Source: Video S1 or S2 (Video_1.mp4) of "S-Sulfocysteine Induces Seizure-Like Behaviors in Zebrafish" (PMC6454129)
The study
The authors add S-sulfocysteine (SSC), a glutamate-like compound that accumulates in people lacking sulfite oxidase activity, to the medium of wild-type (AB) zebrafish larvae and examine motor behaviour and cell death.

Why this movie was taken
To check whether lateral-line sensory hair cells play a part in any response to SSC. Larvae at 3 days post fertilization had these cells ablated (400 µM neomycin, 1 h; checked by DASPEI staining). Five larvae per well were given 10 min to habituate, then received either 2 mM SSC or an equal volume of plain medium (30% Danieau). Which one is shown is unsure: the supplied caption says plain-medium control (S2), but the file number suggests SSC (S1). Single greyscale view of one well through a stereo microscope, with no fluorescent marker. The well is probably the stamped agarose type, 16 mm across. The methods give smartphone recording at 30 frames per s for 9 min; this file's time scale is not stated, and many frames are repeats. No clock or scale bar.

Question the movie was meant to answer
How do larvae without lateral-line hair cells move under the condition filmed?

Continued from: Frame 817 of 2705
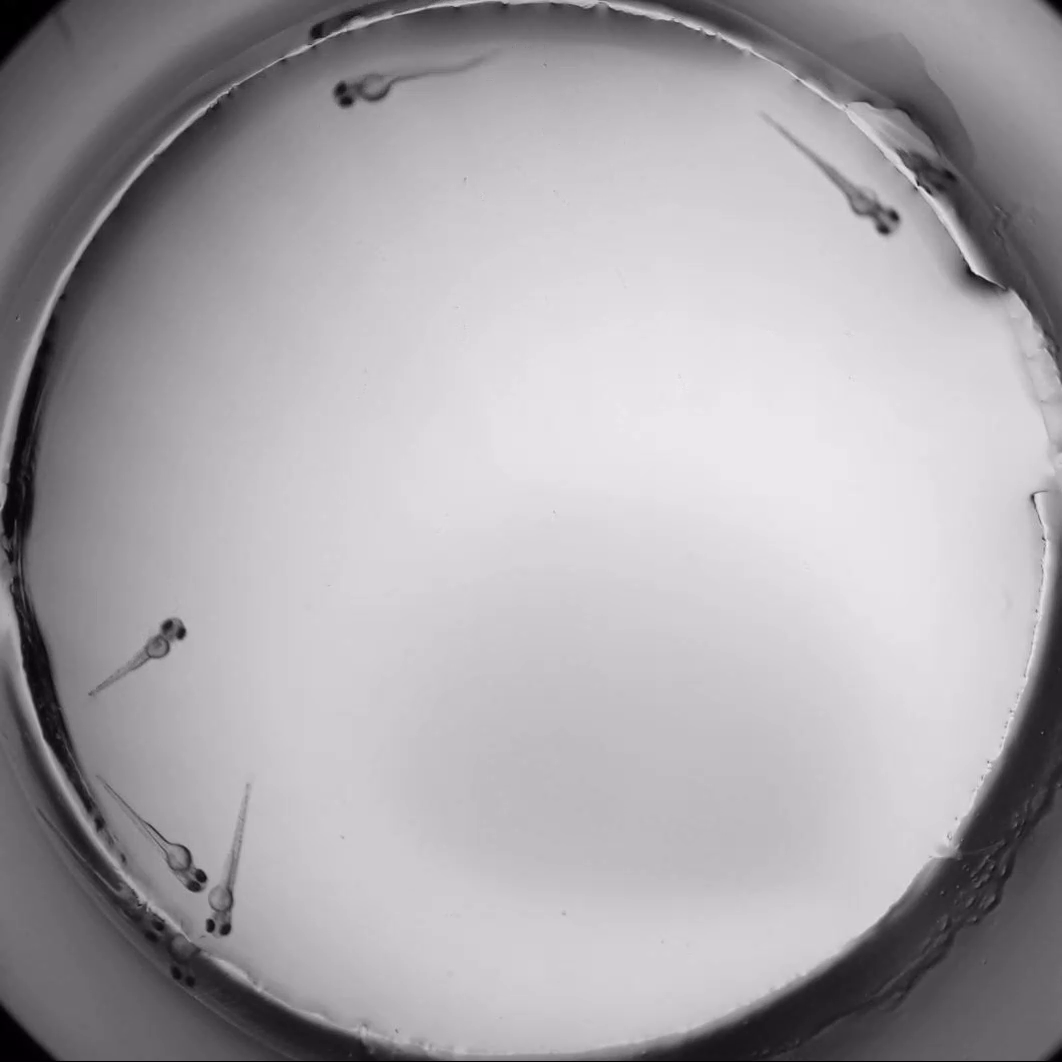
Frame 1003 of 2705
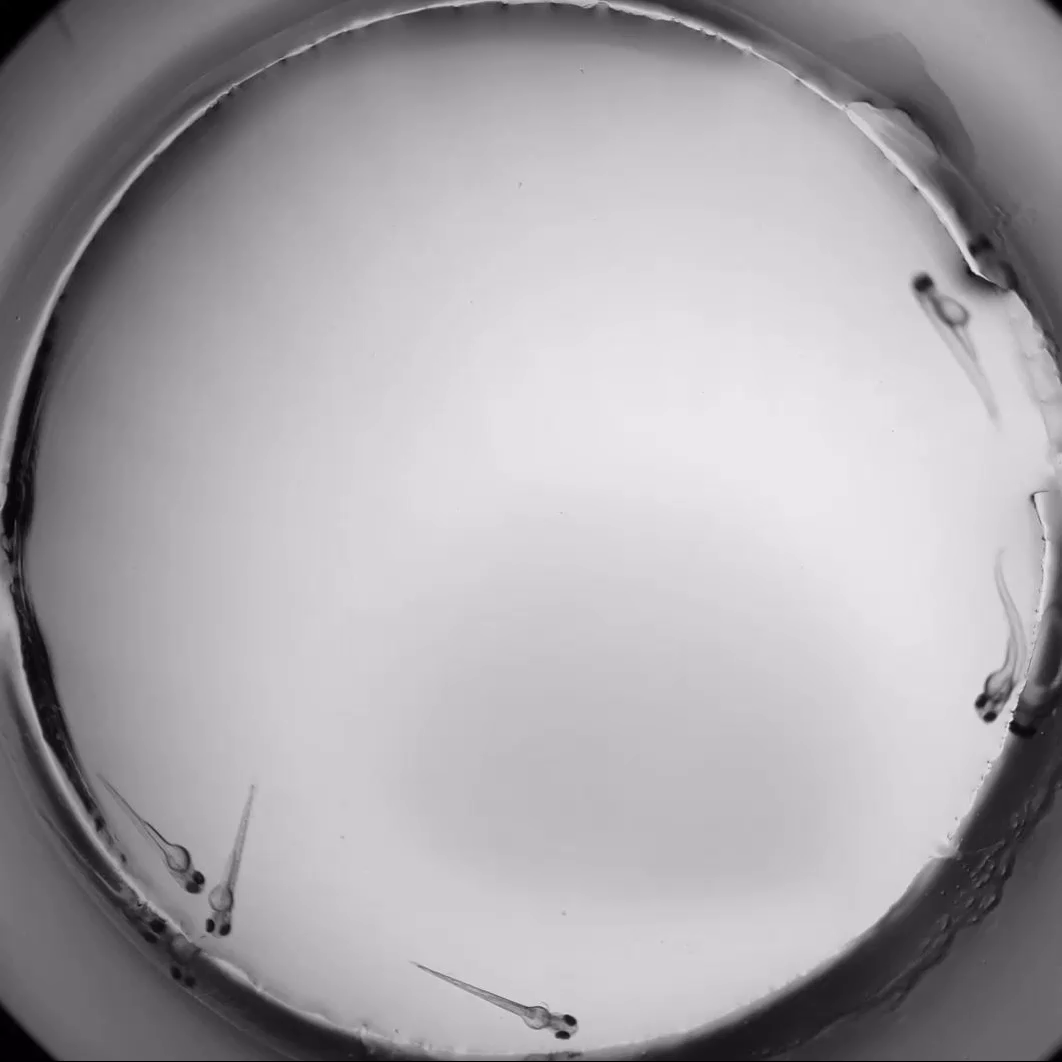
Locomotor drive appears in three larvae one after another, with contact probably recruiting only the last. The larva on the far side first creeps along the rim, then swims around more than half the well, passing three resting larvae without setting them off. It slows on the opposite side, tilted with one eye visible, its tail swinging in broad bends with little advance. Brainstem and spinal circuits can therefore chain bouts while balance remains poor.

The larva that had righted itself leaves later, with its tail strongly bent and no swimmer near it, passes close to the pair and stops at the rim a few images on. Spontaneous drive is the simplest explanation. It is already resting again when the tilted swimmer rolls upright, follows the rim and brings its head within about half a body length of the larva ahead. By the next image that larva has turned off its spot and passed it, nearly three body lengths away, so touch or wake probably triggered this departure.

The three departures are staggered, so they give no evidence of a shared vibration or group synchrony. The pair stays still throughout. Without sustained coiling, either treatment still fits; if ablation worked, such activity does not need lateral-line hair cells.

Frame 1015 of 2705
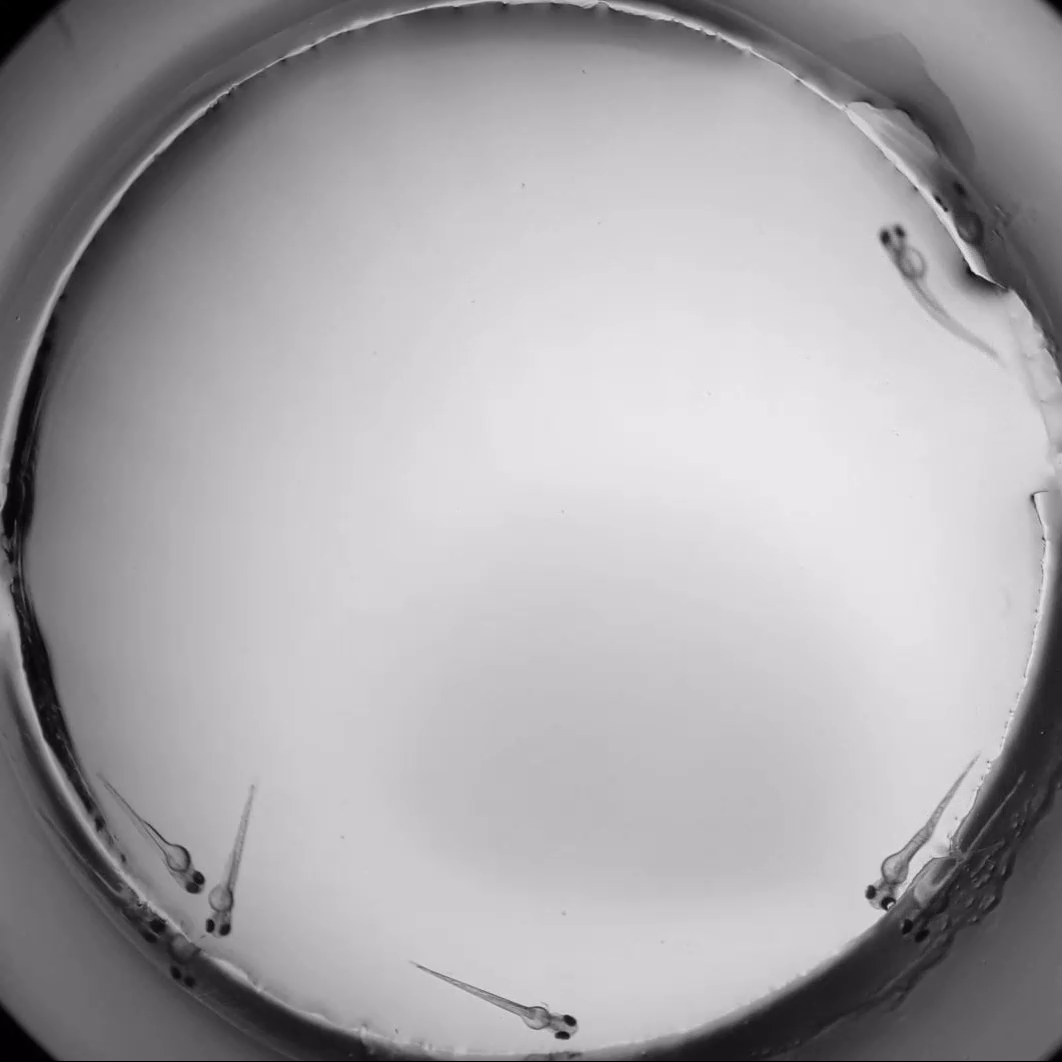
The two larvae that have just met are finishing separate swim bouts. One larva follows the rim for just over a body length, covering most of that distance at the start. Its curved tail then straightens and it slows almost to a stop, upright with both eyes visible. Alternating trunk contractions probably drove the start, and water drag and wall contact probably slowed it once the spinal burst ended.

The second larva creeps forward more slowly along the rim, then rolls from showing one eye to two, its tail still gently bent. Inner-ear balance reflexes or the tail movement itself could right it, so its tilt is again not fixed.

The third recent swimmer remains still after its own earlier bout, and the resting pair has not stirred, so the two bouts spread no further. Without sustained coiling, they identify neither treatment. If ablation worked, stopping and righting do not need lateral-line hair cells.

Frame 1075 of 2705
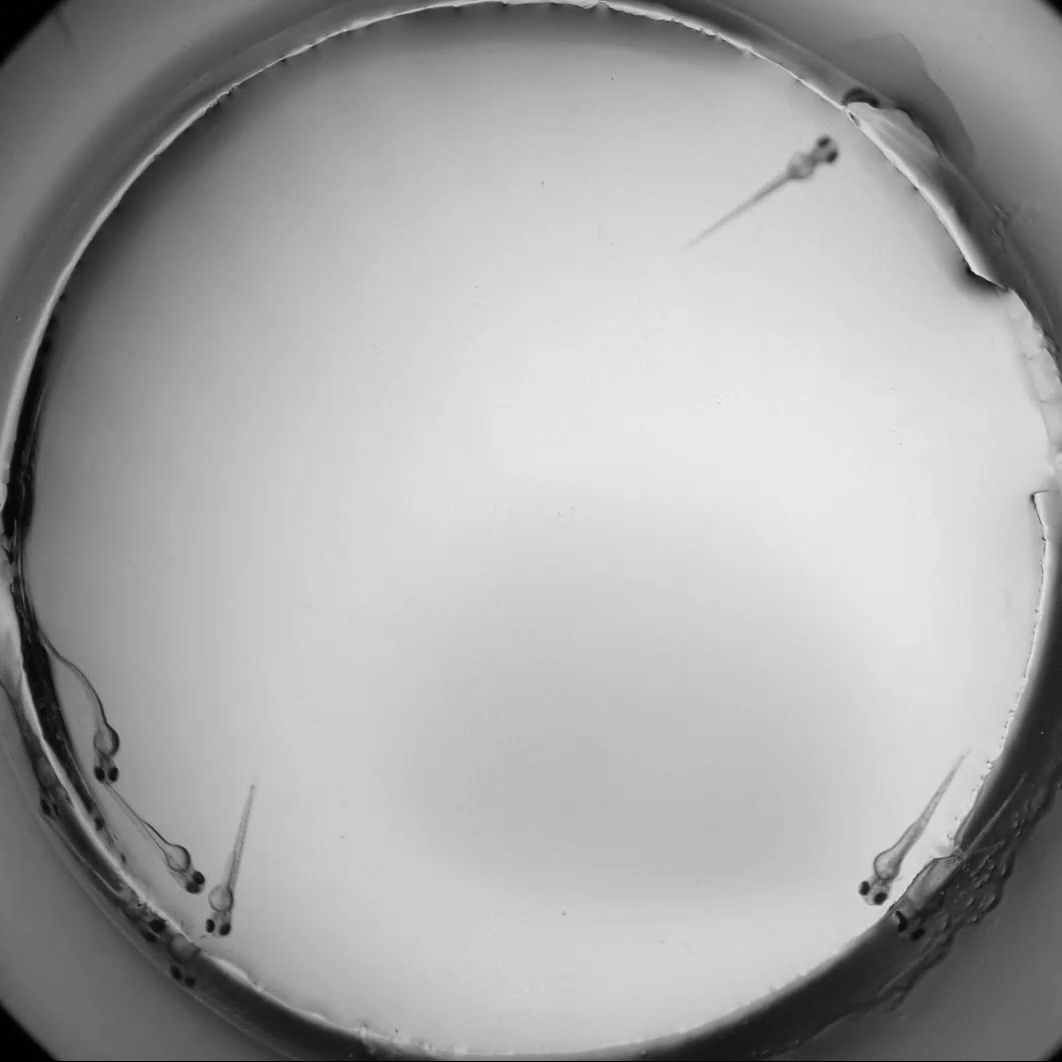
A resting larva leaves the rim on its own and crosses open water, so internal drive alone can launch a long swim. After lying with its trunk straight, it turns through more than a right angle, then covers almost two body lengths between each pair of successive images, its tail strongly curved. No neighbour lies within reach at the start, so larva-to-larva contact cannot explain this departure; spontaneous brainstem drive or wall touch could.

As it arrives at the far wall, one larva faces the wall, straight and upright, and another, tilted, is well along the rim. The crosser came in upright, and the larva resting there was tilted and already pointed that way, so the crosser probably stopped head-on and the resident left, prompted by touch or wake. A swap of identities is less likely.

The rim swimmer then follows the wall to the resting pair, upright, its trunk in an S-shaped bend that fits an alternating wave of contraction. The pair stays still, again showing weak recruitment. If ablation worked, none of this needs lateral-line hair cells; without convulsions, either treatment fits.

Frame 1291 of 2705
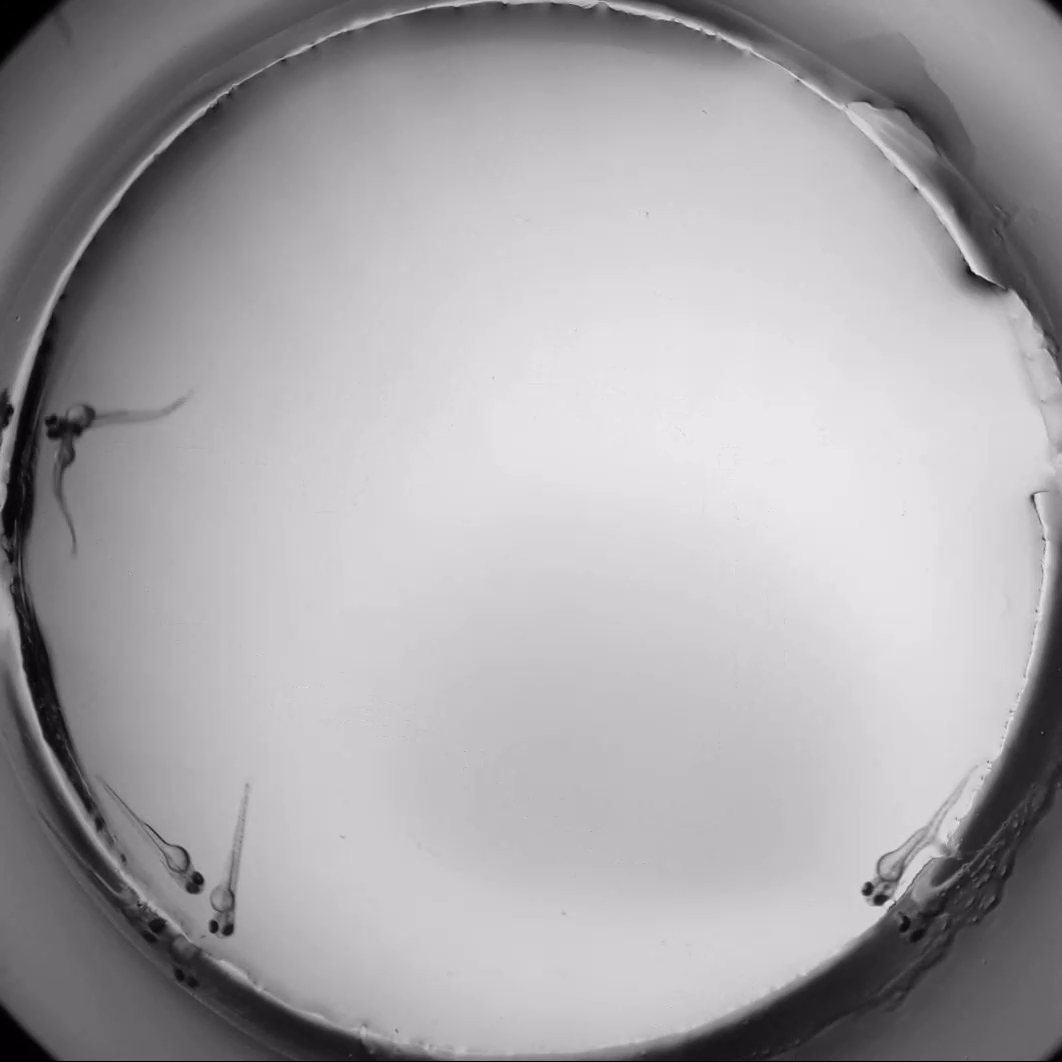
One larva now swims in repeated loops through open water, always turning the same way, so its brainstem and spinal circuits are restarting long bouts and steering them with a consistent bias. It first works its way across the resting pair, curling its tail over them, and neither responds. It then leaves across open water and makes three loops, each a fast arc with a strongly bent tail followed by a slow drift, sometimes tilted, near the side it started from. The arcs run clear of the wall, so wall guidance cannot explain the turning, and no larva is near enough to touch when the later loops begin. A left-right asymmetry in descending drive is a likelier cause.

The larva at the far wall meanwhile follows the rim to the pair, pauses, swims on and rests further along the wall. Late on, it too leaves for open water, starting about two body lengths from the looping larva, so contact cannot explain its departure. It stops at the far wall, and the looping larva follows, ending head to head with it.

SSC could raise this excitability, but so could individual arousal. The pair ignores direct contact, and the fifth larva only bends its tail, so activity is intensifying in two animals rather than spreading. The broad bends belong to travelling larvae, not to sustained coiling. If ablation worked, this vigorous swimming does not need lateral-line hair cells.

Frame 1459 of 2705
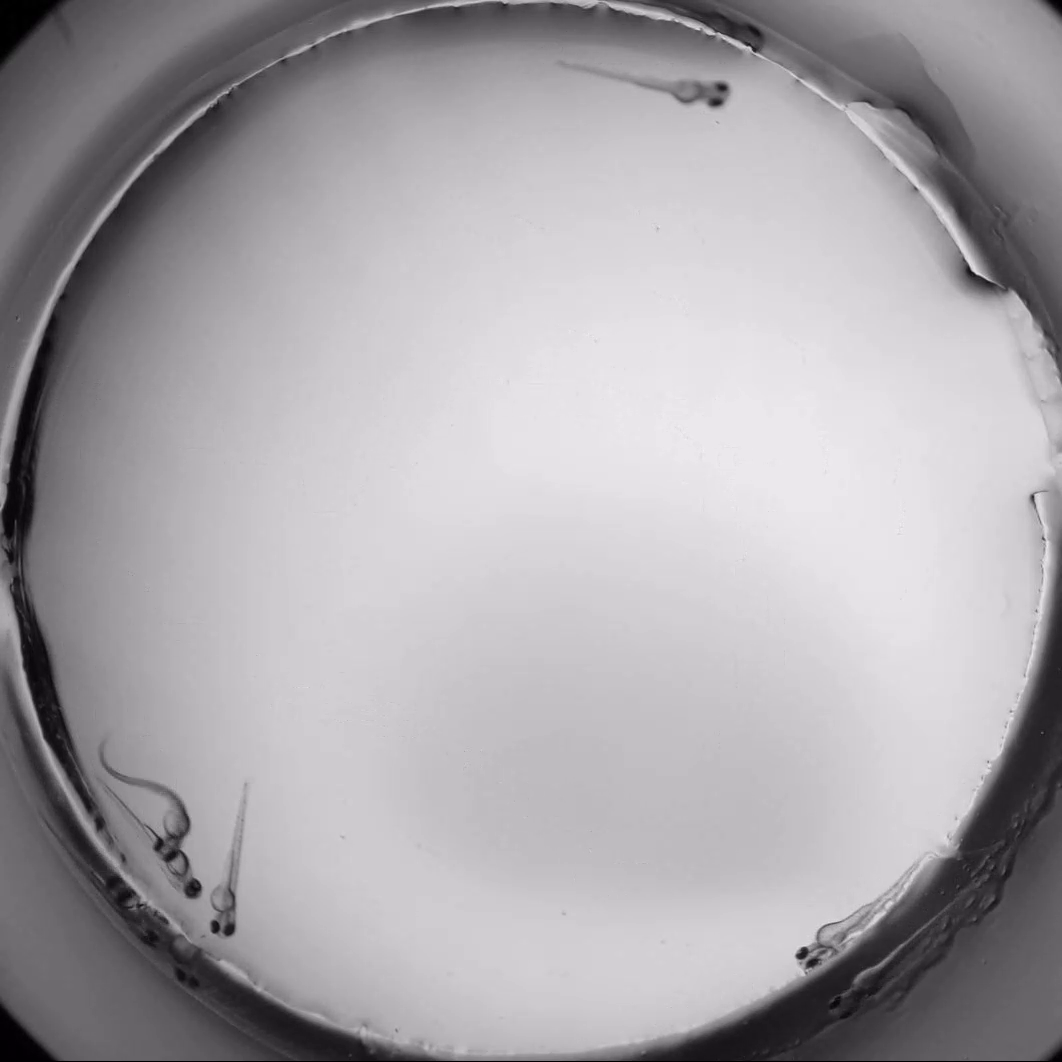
The vigorous swimming breaks off and gives way to rest and separate bouts, so high locomotor drive is not sustained. After the head-to-head contact, one larva is quickly more than four body lengths away, then stays still with a straight trunk. It was probably the rim-aligned animal, already facing that way; touch through the trigeminal nerve may have triggered its departure.

The other rolls to show one eye and pivots slowly at the wall, then moves more than a body length along the rim in each of the last two steps. It ends against the resting pair with its tail in an S-shaped bend, which fits an alternating wave of trunk contraction. The pair again ignores contact.

The fifth larva flexes its tail, then advances less than a body length late on, too far away for contact to explain it. My earlier reading of intensifying activity now looks like a temporary burst. Without sustained coiling, either treatment fits.

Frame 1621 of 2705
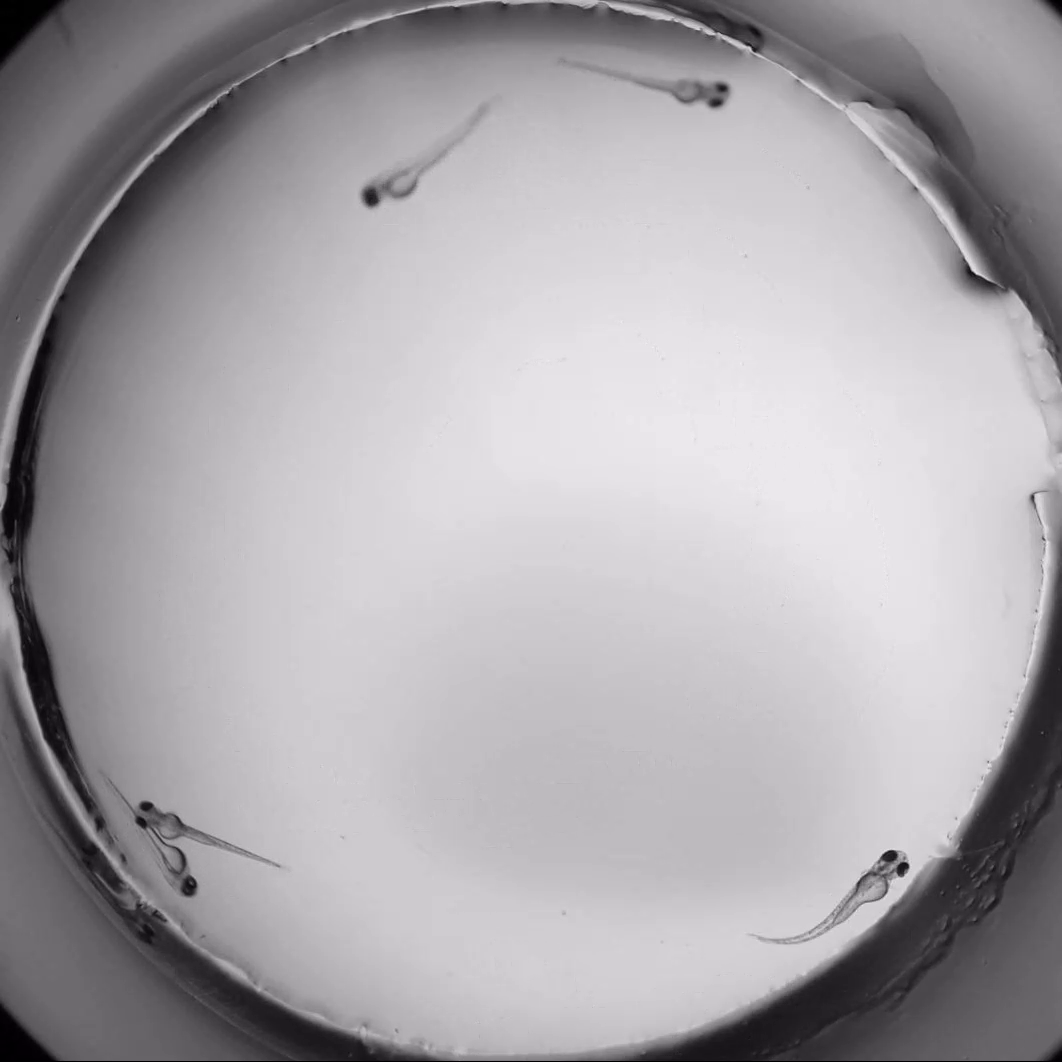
Vigorous swimming returns, so the last burst was not an isolated episode, and locomotor drive now waxes and wanes. The larva beside the pair swims round the well over several successive images, its tail strongly curved, then drifts and tilts as it comes back. It rights itself, repeats the loop in the same direction and slows at the end, again tilted onto its side. The shared turning direction fits a left-right bias in the motor circuits, since part of each loop runs clear of the wall.

As the swimmer passes close to the tail of the upright pair member, that larva turns sharply across its partner, its tail bent in a broad curve, and comes to rest with its head the other way. Touch or wake probably triggered this turn, the first movement by this larva since early in the movie, which weakens my view that the pair ignores neighbours. The side-lying partner still does not respond although a body now lies across it.

The fifth larva creeps along the rim in small steps, then reverses and covers about two body lengths with no neighbour near; the last stays motionless throughout. Drive thus differs widely between animals, without sustained coiling, and either treatment still fits.

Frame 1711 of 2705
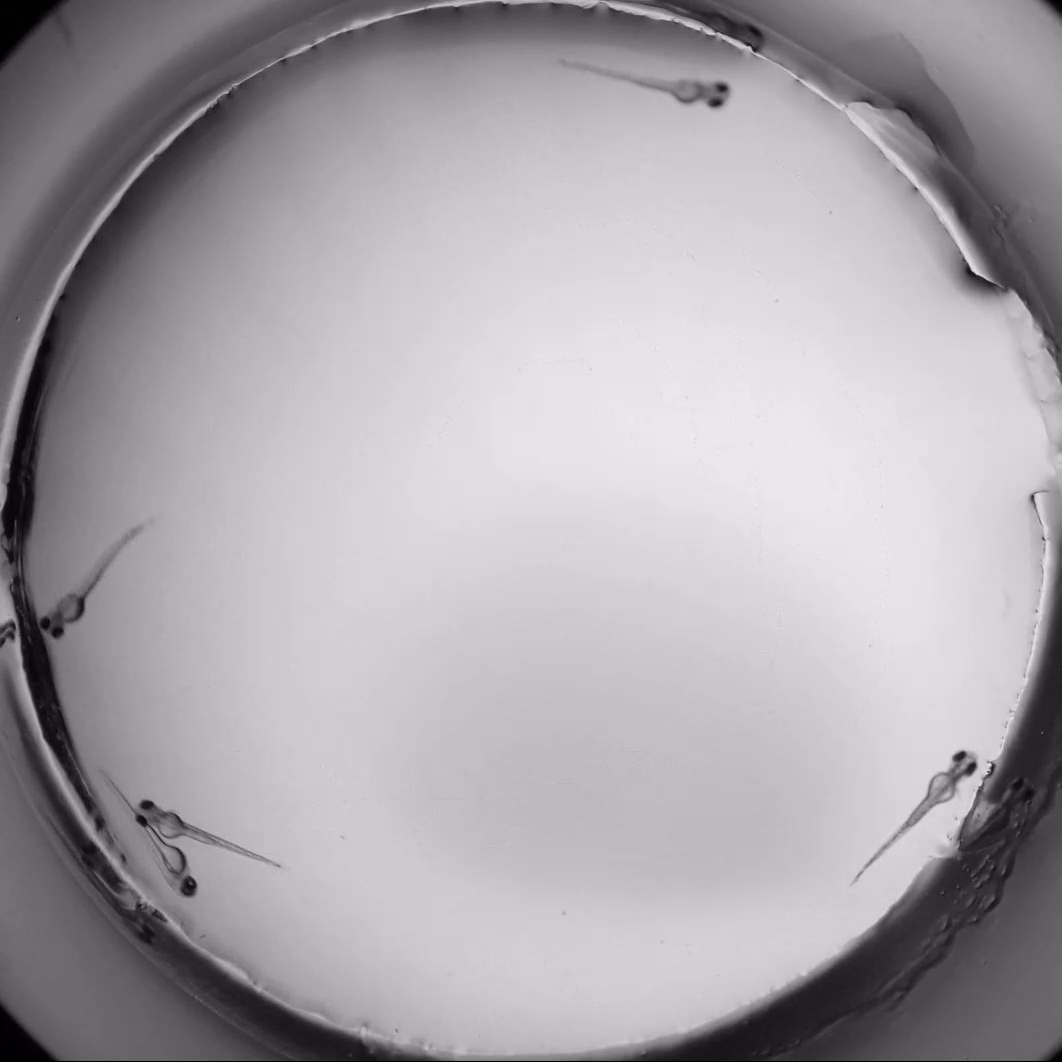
The second vigorous episode winds down, which supports locomotor drive that waxes and wanes rather than climbing steadily. The tilted swimmer drifts forward slightly, then covers more than two body lengths to the wall over two successive images. There it only creeps along the rim toward the resting pair, its tail bending and partly relaxing, and ends upright with both eyes visible. Spinal output has probably fallen to weak bursts while balance reflexes right the body, although wall contact could also slow or roll it.

The fifth larva straightens its curved tail and advances less than a body length early on, then stays still, as expected when a short motor burst ends and water drag stops the glide.

The crossed pair remains in contact without moving. Skin sensory neurons may adapt to steady touch, or these larvae may be poorly responsive; the ablation need not explain it. The last larva is still motionless. This decline, without convulsions, fits either treatment.

